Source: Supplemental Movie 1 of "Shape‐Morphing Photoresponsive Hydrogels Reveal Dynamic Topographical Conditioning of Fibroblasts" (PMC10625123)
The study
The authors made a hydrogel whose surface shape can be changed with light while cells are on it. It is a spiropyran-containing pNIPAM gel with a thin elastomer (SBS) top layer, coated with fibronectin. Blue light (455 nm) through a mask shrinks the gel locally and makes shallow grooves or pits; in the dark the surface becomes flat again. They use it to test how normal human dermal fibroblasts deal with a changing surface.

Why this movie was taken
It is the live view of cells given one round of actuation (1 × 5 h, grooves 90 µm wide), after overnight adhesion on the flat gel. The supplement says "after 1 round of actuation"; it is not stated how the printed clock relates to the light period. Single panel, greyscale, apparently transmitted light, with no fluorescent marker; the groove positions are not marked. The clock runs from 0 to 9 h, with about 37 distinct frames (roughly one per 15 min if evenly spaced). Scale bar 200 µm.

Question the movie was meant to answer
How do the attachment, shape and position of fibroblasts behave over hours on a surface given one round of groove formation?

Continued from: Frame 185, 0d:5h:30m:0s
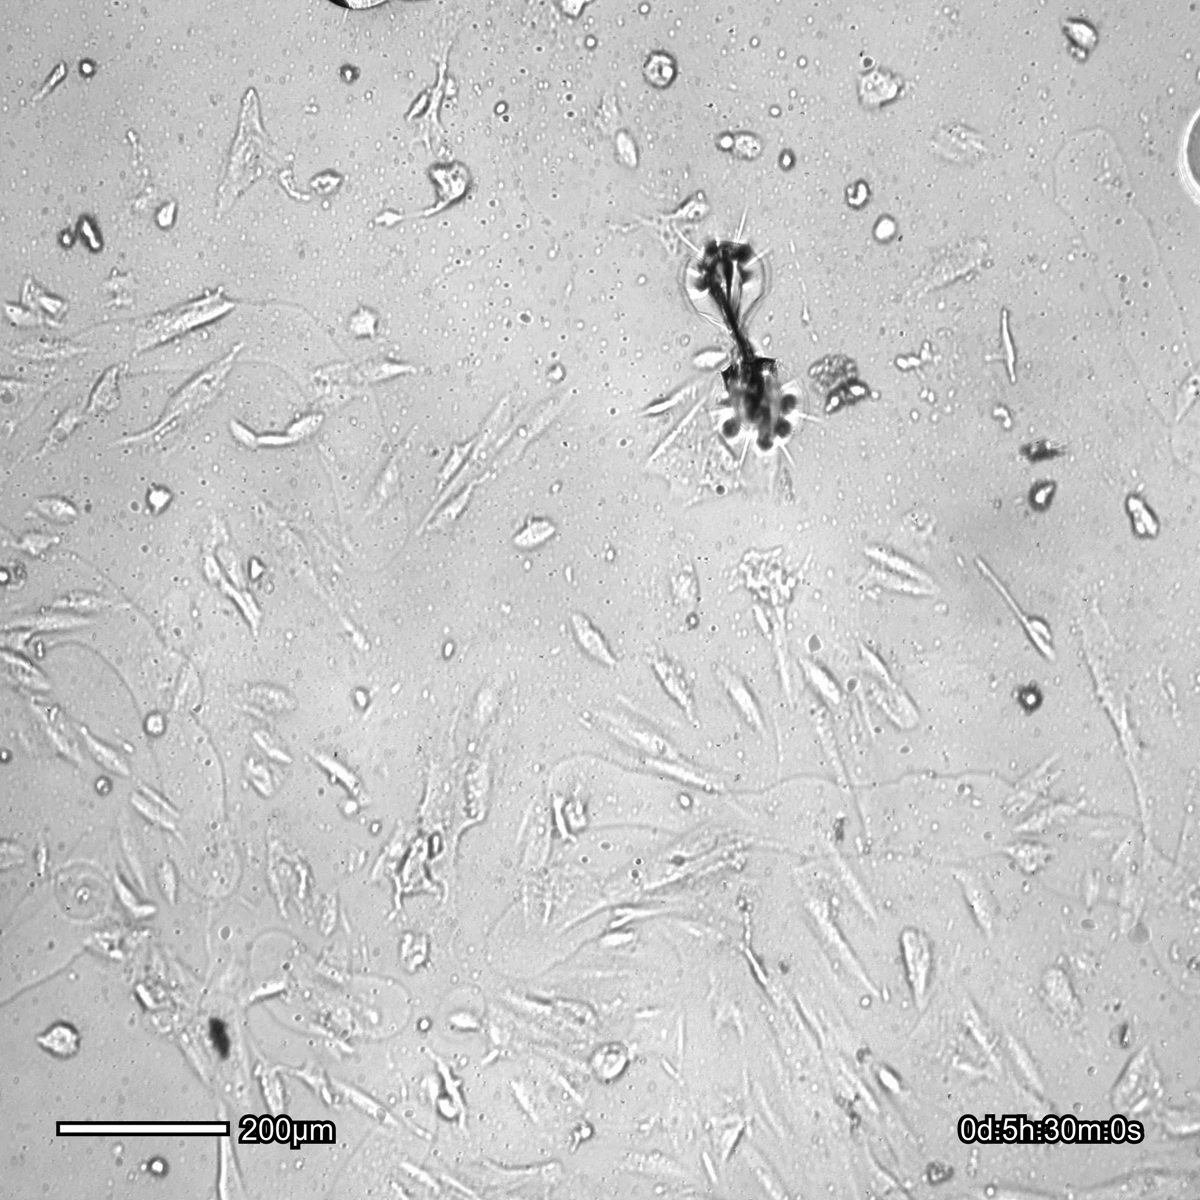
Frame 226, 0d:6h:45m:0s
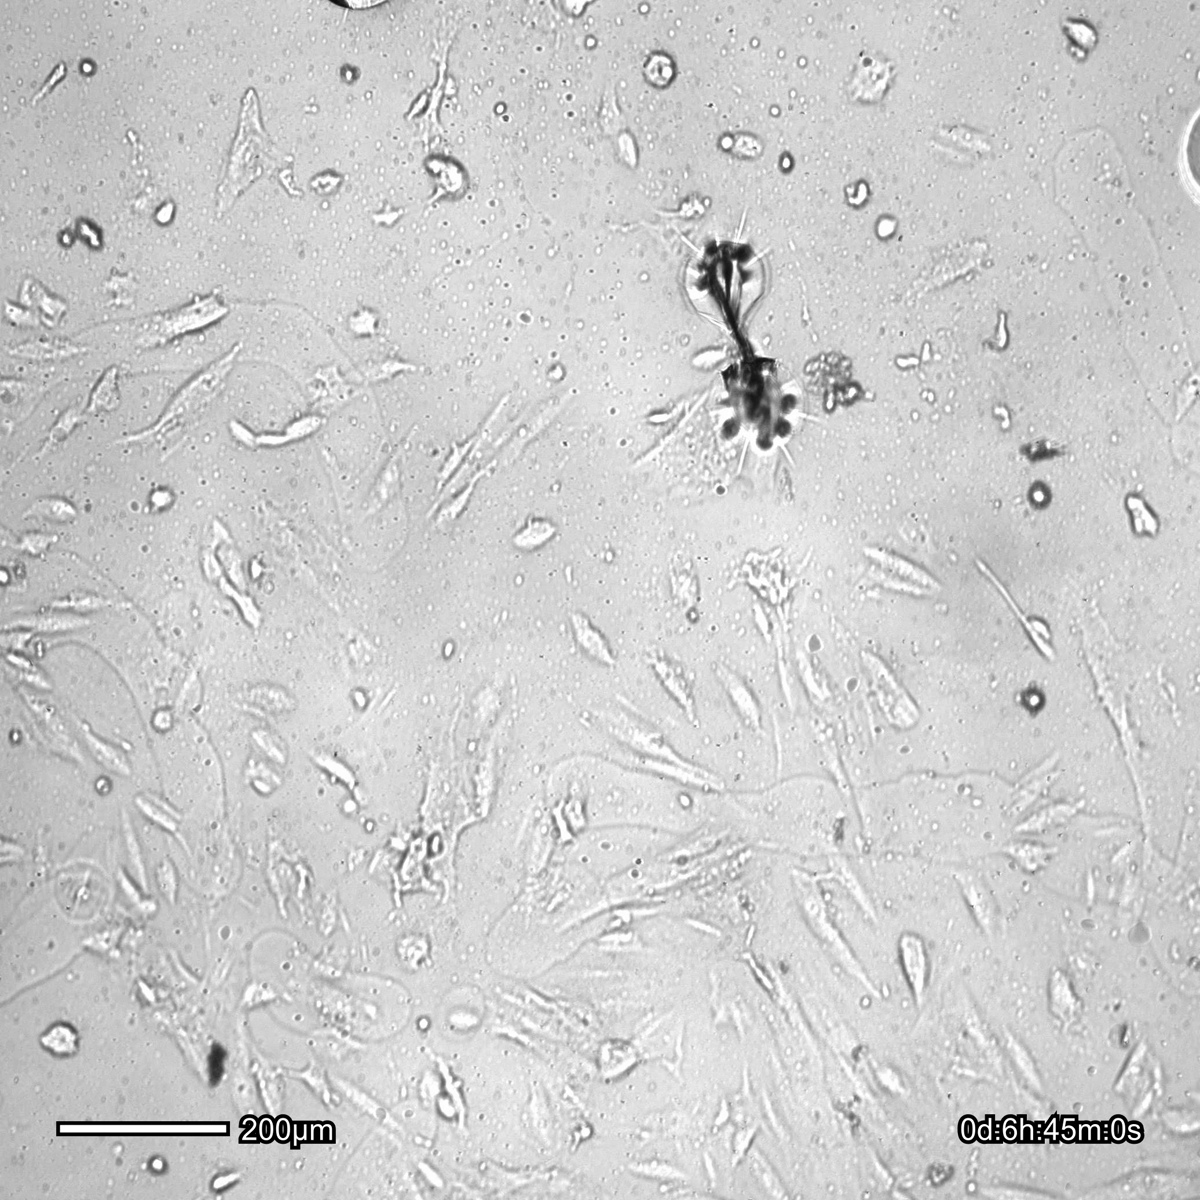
Fibroblasts keep switching between grip and retraction one by one, while most hold their positions and directions. On the sparse side, the curved cell draws in the stub of its process from about 6h and rounds in place. The patch some 60-70 µm from its edge, which had separated hours earlier, stays attached, grows pointed corners and keeps a faint strand to the body. It is probably cytoplasm held by surviving tip adhesions, still able to spread. A slender spindle there also shortens, from about 85 µm at 5h30m to 55 µm at 6h15m and 40 µm at 6h45m; one end curls into a hook as it moves toward the other. Beside the film defect, the former spindle loses its last strand and stays a compact body of about 30 µm. The cell beside dark debris completes its rounding and stays spherical without dividing, so detachment or death becomes more plausible, though delayed mitosis is not excluded.

In the dense region, a round cell becomes angular from 5h45m with thin extensions toward its neighbours, so it has some grip although its body stays thick. A dark particle moves about 30 µm there between 5h30m and 6h30m and then stops, probably carried by the cell it touches, since fixed landmarks stay put. No groove-related alignment emerges.

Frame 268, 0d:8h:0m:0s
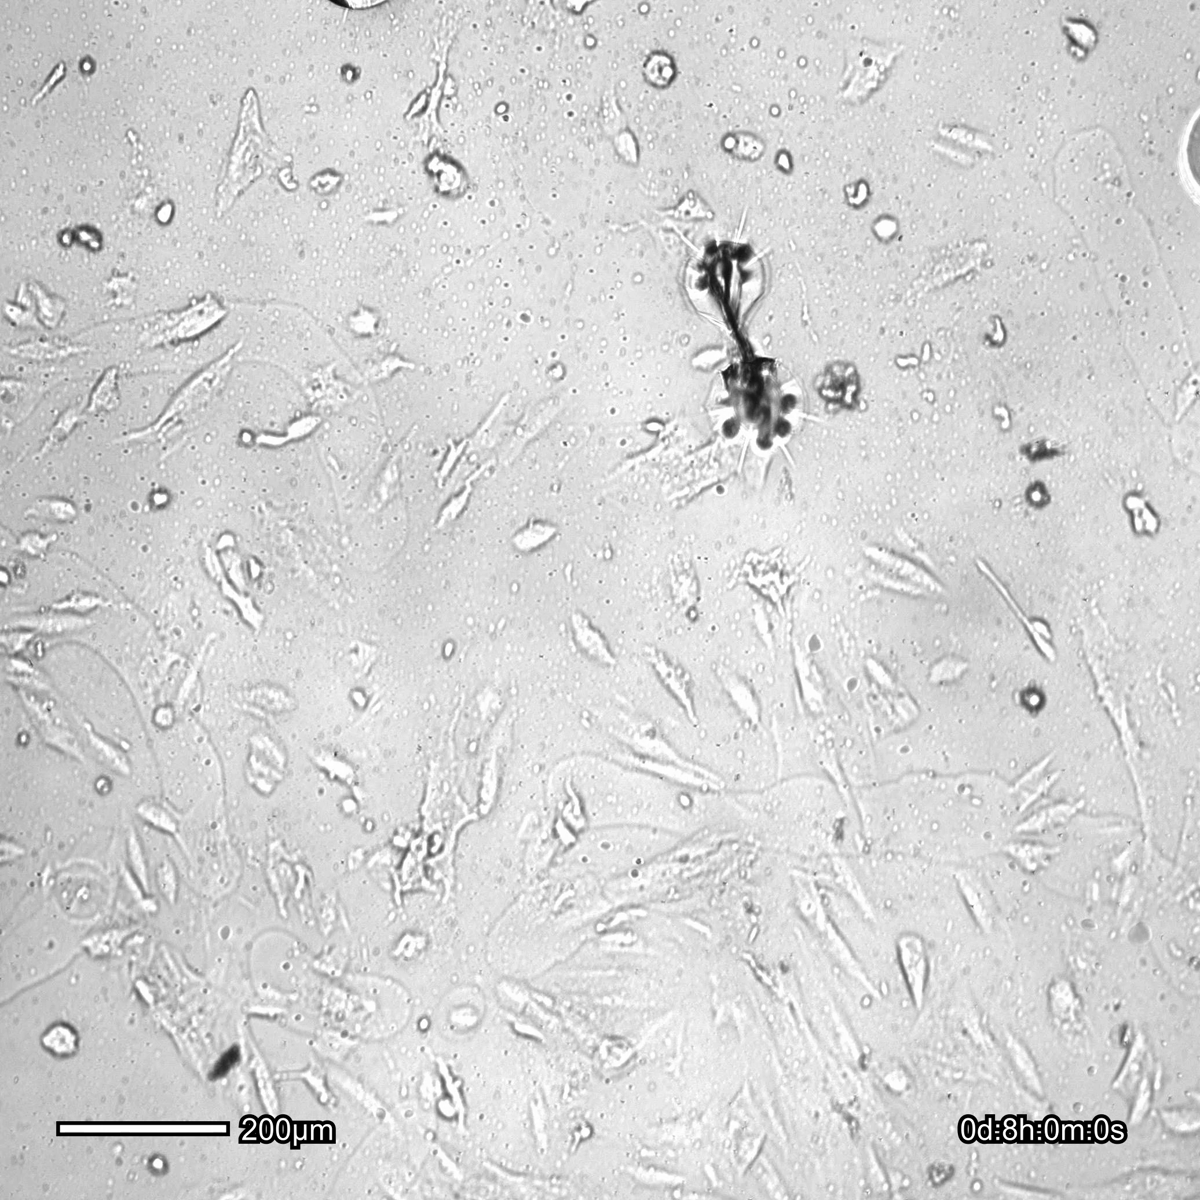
Fibroblasts still remodel one by one while most hold their grip and direction. In the dense region, one thick arm of a curved cell shortens from its free tip at about 7h15m-7h30m and by 7h45m is a bright ball of about 20 µm at the bend, with a narrow gap from the rest, which hardly changes. The tip adhesions therefore failed. The arm may have been a separate small cell, since a seam marked the junction beforehand.

Beside the film defect, a broad cell that had been stretched as a triangle releases its taut edge between 7h and 7h15m. By 7h45m it spreads pointed lobes away from the defect, so lost grip on one side is followed by protrusion on the other. On the sparse side, a round, granular cell becomes angular with pointed edges, so it is gaining contact with the fibronectin, while the last strand between the curved-process cell and its patch disappears by about 7h15m.

A pale oval cell about 45 µm long appears among the central cells between 7h30m and 7h45m and stays put. It either settled from the medium or was a very thin cell already there, now contracting into view; faint streaks lay at this spot in the first hours, but by 7h30m no clear outline remained.

The cell beside dark debris remains spherical, neither dividing nor re-spreading, which further favours detachment or death over mitosis. The granular clump beside the defect also compacts, perhaps dying. No groove axis emerges.

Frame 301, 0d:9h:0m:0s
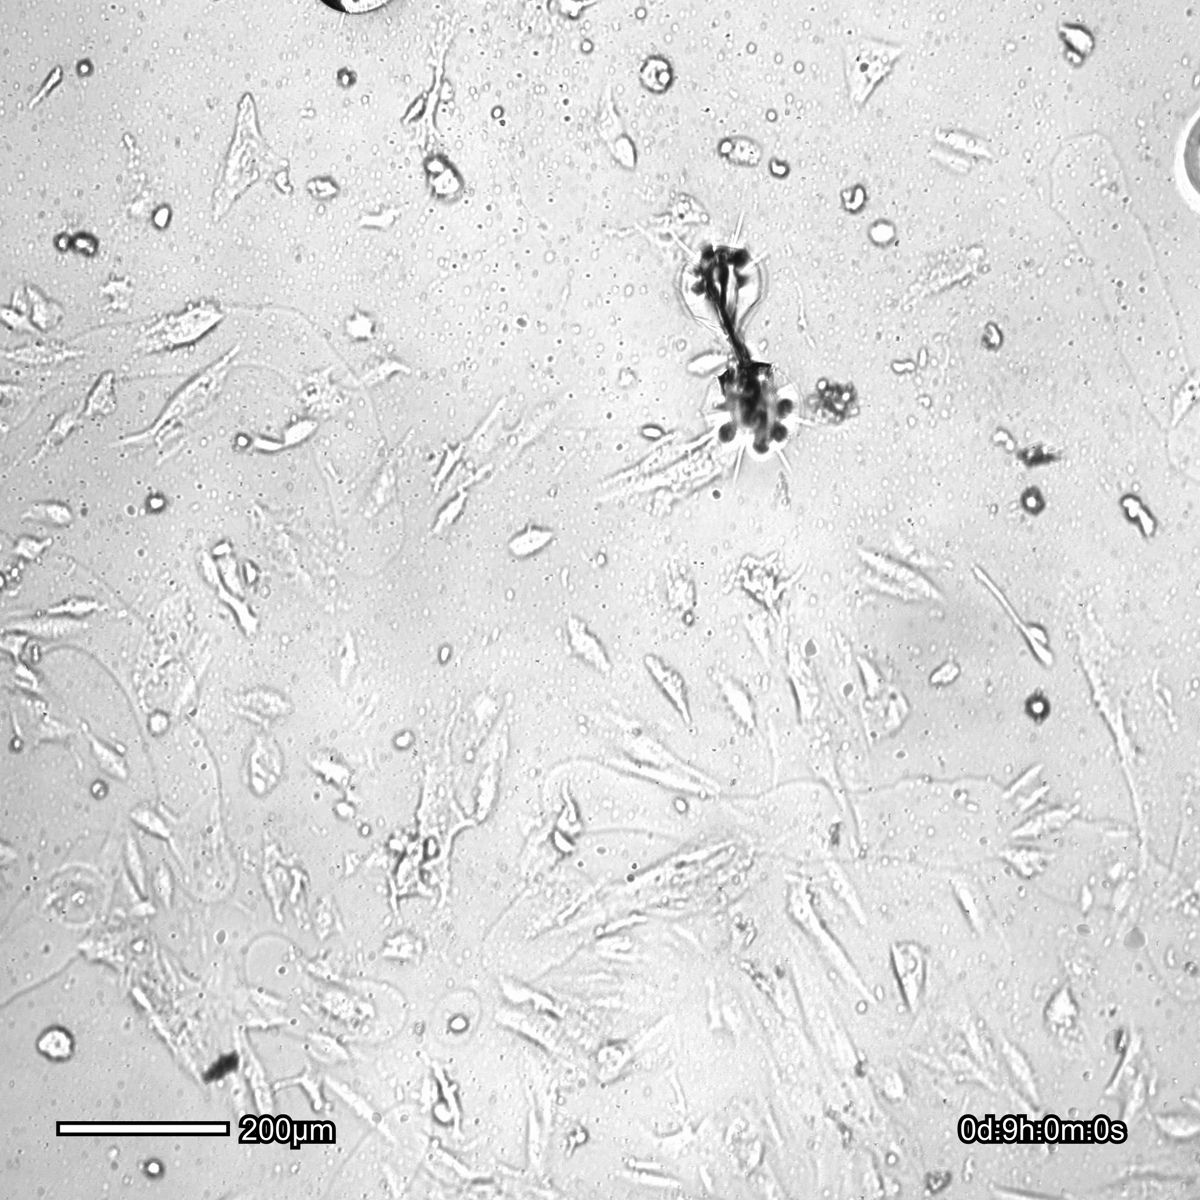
Fibroblasts end the movie still attached and mostly polarised, with single cells continuing to shift between spreading and contraction. Beside the film defect, the broad cell withdraws its remaining pointed edge from under the defect between 8h15m and 8h30m, leaving a longer, better-defined spindle directed away from it. It is probably completing its repolarisation, with contraction clearing one edge while adhesions hold the opposite end. On the sparse side, the cell that had become angular is now a sharp-cornered triangle, as expected when a few corner adhesions resist actomyosin tension, so its re-spreading is sustained.

The pale oval among the central cells goes the other way, compacting within 15 min from about 45 to 33 µm and becoming more refractile while nearby cells stay equally sharp. Its grip is probably weak, though settling onto the film could also sharpen it. The long cell keeps its taut process, and the cell beside dark debris stays spherical, still undivided. In the last 15 min the loose refractile body jumps about 33 µm beyond a small shift of the whole field, which supports passive carriage.

Over 9 h, no mass detachment or shared alignment appears, and most cells end within about 15 µm of where they began. With unmarked grooves, no flat control and unknown light timing, these changes could be ordinary fibroblast remodelling; local groove effects remain possible.

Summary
Fibroblasts hold fibronectin through adhesions that, from other work, are integrin-based and loaded by actomyosin. Cell shape follows the balance between adhesion, protrusion and contraction. At 0h most cells were flat spindles, parallel only in local patches. Over 9 h most kept their place and direction, while individual cells changed shape at different times.

The long cell lost its broad end between 2h and 2h15m, but its process stayed straight and its body barely moved. An elongated structure parted into two bodies by 3h15m; one compacted, then spread into a triangle by 9h. A central cell contracted to an oval by 3h, re-elongated from about 3h15m–3h30m and later flattened into a spread spindle, so contraction was reversible. Others did not recover: the spindle beside the film defect shortened from about 175 µm to a compact body by 6h45m, and the cell beside dark debris rounded from about 4h45m and stayed round without dividing, so it had probably detached or was dying. A curved process pinched off its tip by about 2h, and the tip patch later broadened. One arm of a curved cell rounded into a ball by 7h45m. These changes fit adhesions failing and re-forming locally.

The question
The movie answers this partly. Attachment is clear: comparing 0h, 4h15m and 9h, most fibroblasts stay attached, without mass release. Position is strikingly stable: among about 100 cell-sized features followed from 30 min to 8h45m, the median net shift is about 4 µm and roughly 80% move less than 15 µm, after removing sample drift. This is a low estimate, because fixed film texture is followed too. Shape is dynamic: cells shorten, round or re-spread individually (1h45m, 4h15m, 6h45m), and several are more compact by 9h. No shared orientation or new 90 µm banding emerges.

The movie does not show that grooves caused or prevented any of this. Groove positions and depth are not visible, the clock is not tied to the light, and no flat or illuminated control is shown. The companion movie after two rounds also shows little displacement in its first 9 h, but it is not a flat control. A small alignment effect would need measurement.

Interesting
1. The cells reshape but hardly travel. Human dermal fibroblasts on adsorbed fibronectin elsewhere crawl at about 10–24 µm/h (PMC5858633). Firm adhesion, crowding, the soft film or light stress could each hold them here; 450 nm light stimulates dermal fibroblasts at low dose and inhibits them at high dose (PMC12383942). I am confident in the low displacement, not in the cause. Test: track nuclei on flat, dark, illuminated and grooved films with a viability dye.

2. The long cell keeps a straight process for almost 7 h after losing its end. The remaining tip may be anchored, or microtubules may stiffen the process. I am confident in the persistence, not the mechanism. Test: image paxillin and tubulin, then cut the process by laser or add nocodazole.

3. The tip patch left by the curved process more than doubles in width after it is joined to its cell only by a strand, and persists after the strand disappears. It may have been fed through the strand or have spread on its own adhesions. Confidence in the growth is moderate. Test: label membrane and nucleus, then bleach the strand to see whether material passes.

